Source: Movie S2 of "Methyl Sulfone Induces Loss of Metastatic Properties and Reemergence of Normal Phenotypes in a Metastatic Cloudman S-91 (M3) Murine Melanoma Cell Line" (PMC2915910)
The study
The authors culture Cloudman S-91 mouse melanoma cells (sub-clone M3), a metastatic line, with or without the small molecule methyl sulfone (200 mM). They test what the compound does to the cells' growth, movement and shape.

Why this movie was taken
It is the untreated control, to be compared with a companion movie of confluent cells in 200 mM methyl sulfone. The cells are in RPMI medium without the compound, at confluence in a plastic culture dish. It is a single panel of live phase contrast imaging in grey, with no fluorescent marker, taken with a 10x objective on an inverted microscope at 37°C. The methods give 10 min series at 1 frame per 5 s for live cell imaging; the file has 60 frames, so the exact interval and duration of this clip are unsure. No clock or scale bar is visible in the frames supplied.

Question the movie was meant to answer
How do confluent melanoma cells behave without the compound, in shape, in movement and in how they respond to touching neighbours?

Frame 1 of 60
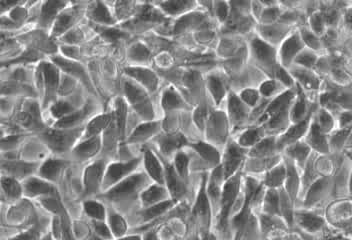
These Cloudman S-91 (M3) cells are transformed melanocytes from a metastatic mouse melanoma, growing here without methyl sulfone. Each cell holds to the plastic through integrin adhesions and takes its shape from actin, myosin and microtubules. Normal melanocytes answer to neighbours: in many untransformed cells, cadherin contacts and Rac/Rho signalling stop protrusion where membranes meet, and crowding slows the cell cycle. Malignant cells often lose part of this contact inhibition, so they keep moving, crawl over one another and pile up. The control tests how far these cells still respond to touch, giving the baseline against which the compound is judged.

At the start the cells have filled the dish, with almost no bare plastic, yet they have not settled into an even sheet. Spindle-shaped, wedge-shaped and polygonal cells lie side by side with no common orientation, and many taper into points wedged between neighbours. Outlines cross in several places, which suggests cells overlapping in more than one layer. Phase halos mark the thicker cell edges, and the scattered round, ringed bodies are probably loosely attached, dividing or dying cells lying above the focal plane. A single frame cannot show whether the cells are moving; that needs the following frames.

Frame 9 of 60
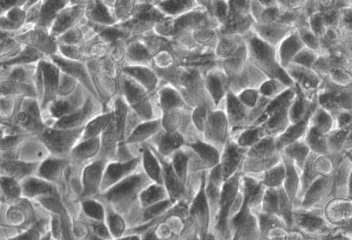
The packed melanoma cells stay nearly in place over this interval while remodelling their edges slightly. Almost every spindle or wedge-shaped cell keeps its neighbours, and no cell crosses another or divides. The clearest change is near the centre, where a dark, angular cell draws in its margins and becomes more compact beneath a pale rounded cell, while the tapered cell beside it holds its place. Such a change probably comes from actomyosin contraction and release of a few adhesions, but the cell could instead be yielding to its neighbours.

This stillness does not show that contact has stopped migration. If the frames are 5 s apart, only about 40 s has passed, too short for a crawling cell to travel far. The overlapping outlines persist, which supports layering. The rounded cells remain, some shifting slightly, as expected if weakly anchored. The first frame is blurred by compression, so fine texture that appears afterwards is not new cell structure.

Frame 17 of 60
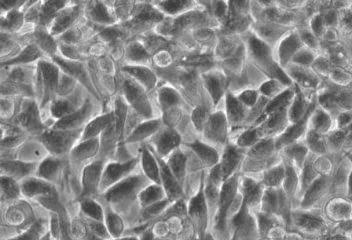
The melanoma cells keep adjusting shape within the crowd, without settling into an even sheet or migrating far. Near the centre, the angular cell keeps a compact body and sharp corners, still touched by the thin tip of the club-shaped cell beside it. Just below, a spindle cell becomes easier to follow as its narrow end threads upward between the angular cell and the tapered cell. It is probably squeezing an actin-supported process through the gap, although shifting neighbours could simply have exposed it. Contact therefore does not freeze shape, but no cell body clearly crosses another.

Most neighbours stay together, consistent with persistent adhesion to the plastic and with crowding. Several ringed, rounded bodies shift or fade, including the pale one above the angular cell, as expected of weakly held cells leaving focus. The gradual remodelling across eight frames makes my earlier reading of only seconds per frame less certain; the interval may be longer.

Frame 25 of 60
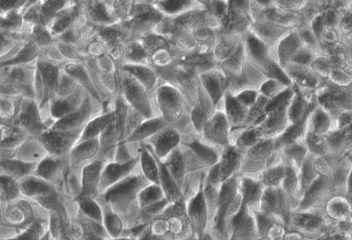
The melanoma cells are still letting go of parts of their hold despite the crowding. The clearest event is a retraction: a long spindle cell in the upper left loses about a quarter of its length within a few frames, pulling in its thin upper end to leave a blunt, bright-edged tip, while its opposite end stays nearly in place. The dark cell alongside that upper end draws back at the same moment, so a pale strip opens between the two. Adhesions there probably let go and myosin tension shortened both cells. If the lost bond joined the cells to each other, this would be a recoil at a contact, like the sudden separation described when colliding cells show contact inhibition (PMC4761371). Release from the plastic alone could look the same, and the body has not advanced, so this is not migration.

Near the centre, the cell above the angular one lengthens downward into the place of the pale rounded body. It may be spreading under or over that body, or the body may have drifted off and exposed it. The angular cell has also lost its sharp corners and become oval, so its earlier compact, cornered shape was temporary. Most other cells keep their neighbours.

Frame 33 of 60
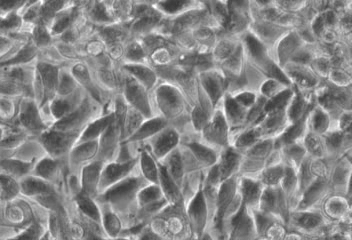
The retracting spindle cell in the upper left keeps shortening without travelling. Its blunt upper end draws toward its lower tip, which stays nearly in place, and narrows into a rounded knob around a small ring, perhaps a vacuole or folded membrane. The retraction is now gradual, as if most of the upper adhesions have already let go and cortical actomyosin is taking up the slack against those still holding below. Beside it, two pale ringed bodies lose their outlines, by flattening or by leaving focus.

The tapered cell beside the angular one now seems to have a front: a flat grey process can be followed from its body across the gap below the oval cell, while its thin tail still holds at the other end. Actin-driven spreading would do this, although the departing pale body may only have uncovered a process already there. That pale body's last trace fades at the lower end of the cell above, which becomes a smooth, full oval, consistent with spreading into that space.

At the lower edge, one of two touching round bodies dims. They could be daughter cells, with this one respreading, but no division was seen. Most neighbours still hold their places.

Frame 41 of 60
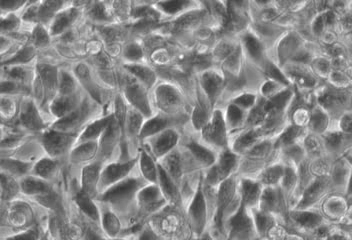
The tapered cell beside the angular one now takes what looks like a crawling step. Its flat front process was already out across the gap; within about three frames its thin tail lets go and pulls into the body, leaving a blunt rear, while the process broadens by the lower edge of the oval cell. The order, front first and then rear, is the usual one for crawling: actin spreads the front, then rear adhesions release under myosin tension. Unlike the upper-left spindle, which has nearly stopped shortening, this cell holds its front as its tail retracts, so touching neighbours does not fully block protrusion.

On the right, a bright, round cell comes in from beyond the field, passes over an attached cell, shifts about one diameter and then rests there for several frames. It most likely drifted in, since an attached cell rounding for division would not arrive this way; whether it will attach cannot be told yet. At the lower edge, the two touching round bodies give way to one lobed cluster. My daughter-cell suggestion now looks weaker; a blebbing, dying cell is more likely, though overlap or focus could contribute.

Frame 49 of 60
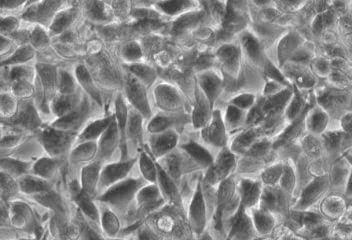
The bright round cell has not attached: after resting over its neighbours it leaves, and what looks like the same cell appears in four successive frames across the field, moving about three of its own diameters per frame, before vanishing. Adhesive crawling would not carry it so far between frames, so it is probably being swept along by moving medium, and its path says nothing about migration. The attached cells it covered remain in place.

The tapered cell beside the angular one keeps drawing in its blunt rear and becomes a compact oval, its body shifting toward the pale front process. That supports a short crawling step, powered by rear contraction, with no passage over a neighbour. Below and to its right, the club-shaped spindle cell becomes darker and blunter at its upper end, probably contracting and thickening.

At the lower edge, the lobed cluster condenses into one small, bright mass, consistent with a dying cell, perhaps engulfed by the pale cell around it, though it could simply lie on top. A smooth round cell in the upper part of the field also turns angular and granular at its surface, which may be blebbing.

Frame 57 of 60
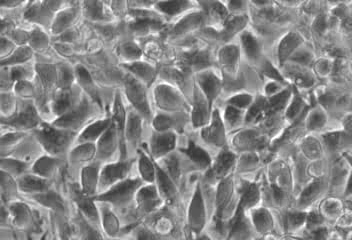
The main change is in how firmly some melanoma cells sit in the layer. On the lower right, a granular oval cell loses its dark contrast within about four frames and its outline turns ragged, while the arched cell touching it changes much less. It hardly moves, and the bright notch between the two was there before, so this is not one cell crossing another. The cell may be rounding up off the dish or dying and losing its dense contents; a local focus change is also possible. In the upper part of the field, the round cell that had roughened collapses into a wide, ragged patch, which looks more like a cell breaking down than an orderly respreading, though without a death marker either is possible.

The tapered cell keeps gathering in its rear and is now small and rounded, its body again shifted toward the pale process, which supports continued slow forward movement. The spindle cell below and to its right stays dark and thick, and its upper end now carries a short spike, probably a remnant still stuck to the dish as the cell contracts. Most neighbours hold their places. Blocky compression makes fine texture unreliable in the latest frames.

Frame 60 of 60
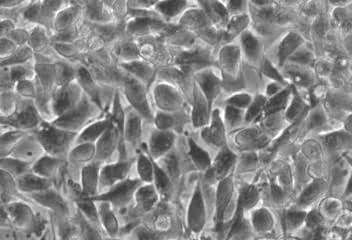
The packed melanoma cells end the clip still contracting in place. Beside the pale process, the dark spindle cell loses its sideways arm by the next frame and becomes a smooth, tapered body pointing toward the process, though a compression block there makes the exact timing unsure. The long wedge cell to its lower left shortens from its lower end and thickens. Local adhesion release and actomyosin tension would explain both.

On the lower right, the granular cell stays pale and ragged, while the arched cell beside it keeps its own curved edge. The outlines therefore remain those of two touching or overlapping cells, and nothing shows that they fused or passed each other.

Without methyl sulfone, then, touching cells travel little but keep protruding and retracting. They stay crowded, irregular and partly layered, with one probable crawling step, some cells that may be lifting off or dying, no clear crossing and no visible division. Whether contact itself holds them in place cannot be told without sparse cells for comparison. Weak contact inhibition is plausible, but a clip of uncertain duration cannot prove it.

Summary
Cloudman melanoma cells grip the dish through adhesions, push edges out with actin and pull them in with myosin. In this confluent, untreated culture they stayed crowded, irregular and apparently layered from frame 1 to frame 60, and most kept their neighbours while changing shape. Around frames 18-21, a spindle cell in the upper left abruptly pulled in its upper end as the cell beside that end also drew back; it then shortened slowly to about frame 33. Meanwhile, the cell above the central angular one enlarged into a smooth oval where a pale body had been. The tapered cell beside the angular one had a flat process out by about frame 30, released its tail around frames 33-37, then drew its body toward the process to the end, probably a short crawling step. From about frame 47 to 53 a granular cell on the lower right turned pale and ragged in place, and by frame 57 a round cell higher in the field had collapsed into a ragged patch; both may be dying or detaching. I saw no division. Times are frame numbers because the interval is unknown; the extent of remodelling makes 5 s per frame seem too short, but this is a guess.

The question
The movie answers partly. Untreated confluent cells remain spindle, wedge or oval shaped, with no common orientation or even sheet (frames 1-60). They move mainly by protruding and retracting in place: the upper-left retraction and the oval cell's enlargement (17-33) are clear, while the tapered cell's step (about 30-60) is probable. Touching neighbours does not stop shape change, but travel is short. Overlapping outlines fit weak contact inhibition, yet no cell clearly crossed another, and the paired recoil at frames 18-21 would fit some remaining response to contact. Phase contrast cannot resolve depth, and there is no sparse culture for comparison. In the companion movie with methyl sulfone, cells keep their shapes and places far more from frame to frame: after allowing for drift, pictures 59 frames apart still correlate at 0.91-0.95, against about 0.42 here. This fits quieter cells under the compound, but neither frame interval is known, so speeds cannot be compared.

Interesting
First, retraction and advance can uncouple. The upper-left spindle lost about a quarter of its length while its other end crept forward only slightly, whereas the tapered cell had a front process out before its tail let go. An established front may decide whether a release becomes a step. I am confident of the shapes, not the cause. Image labelled paxillin and actin at several densities, with and without myosin inhibition.

Second, two round bodies at the lower edge (frames 17-33) became one bright mass by frame 49, surrounded by a pale cell, and it was fainter at frame 60. This could be death followed by engulfment, or cell-in-cell invasion; overlap or focus remains possible, so confidence is low. The paling granular cell and the collapsing round cell raise the same question. Use confocal stacks with membrane, caspase and acid-sensitive dyes.

Third, the spindle and its neighbour drew back together at frames 18-21, as if a shared bond under tension had failed. Confidence is moderate for the paired movement, although one frame there is blurred by compression, and low for a cell-cell bond. Label cadherin and paxillin together, and alter cadherin levels, to see which bond breaks first.

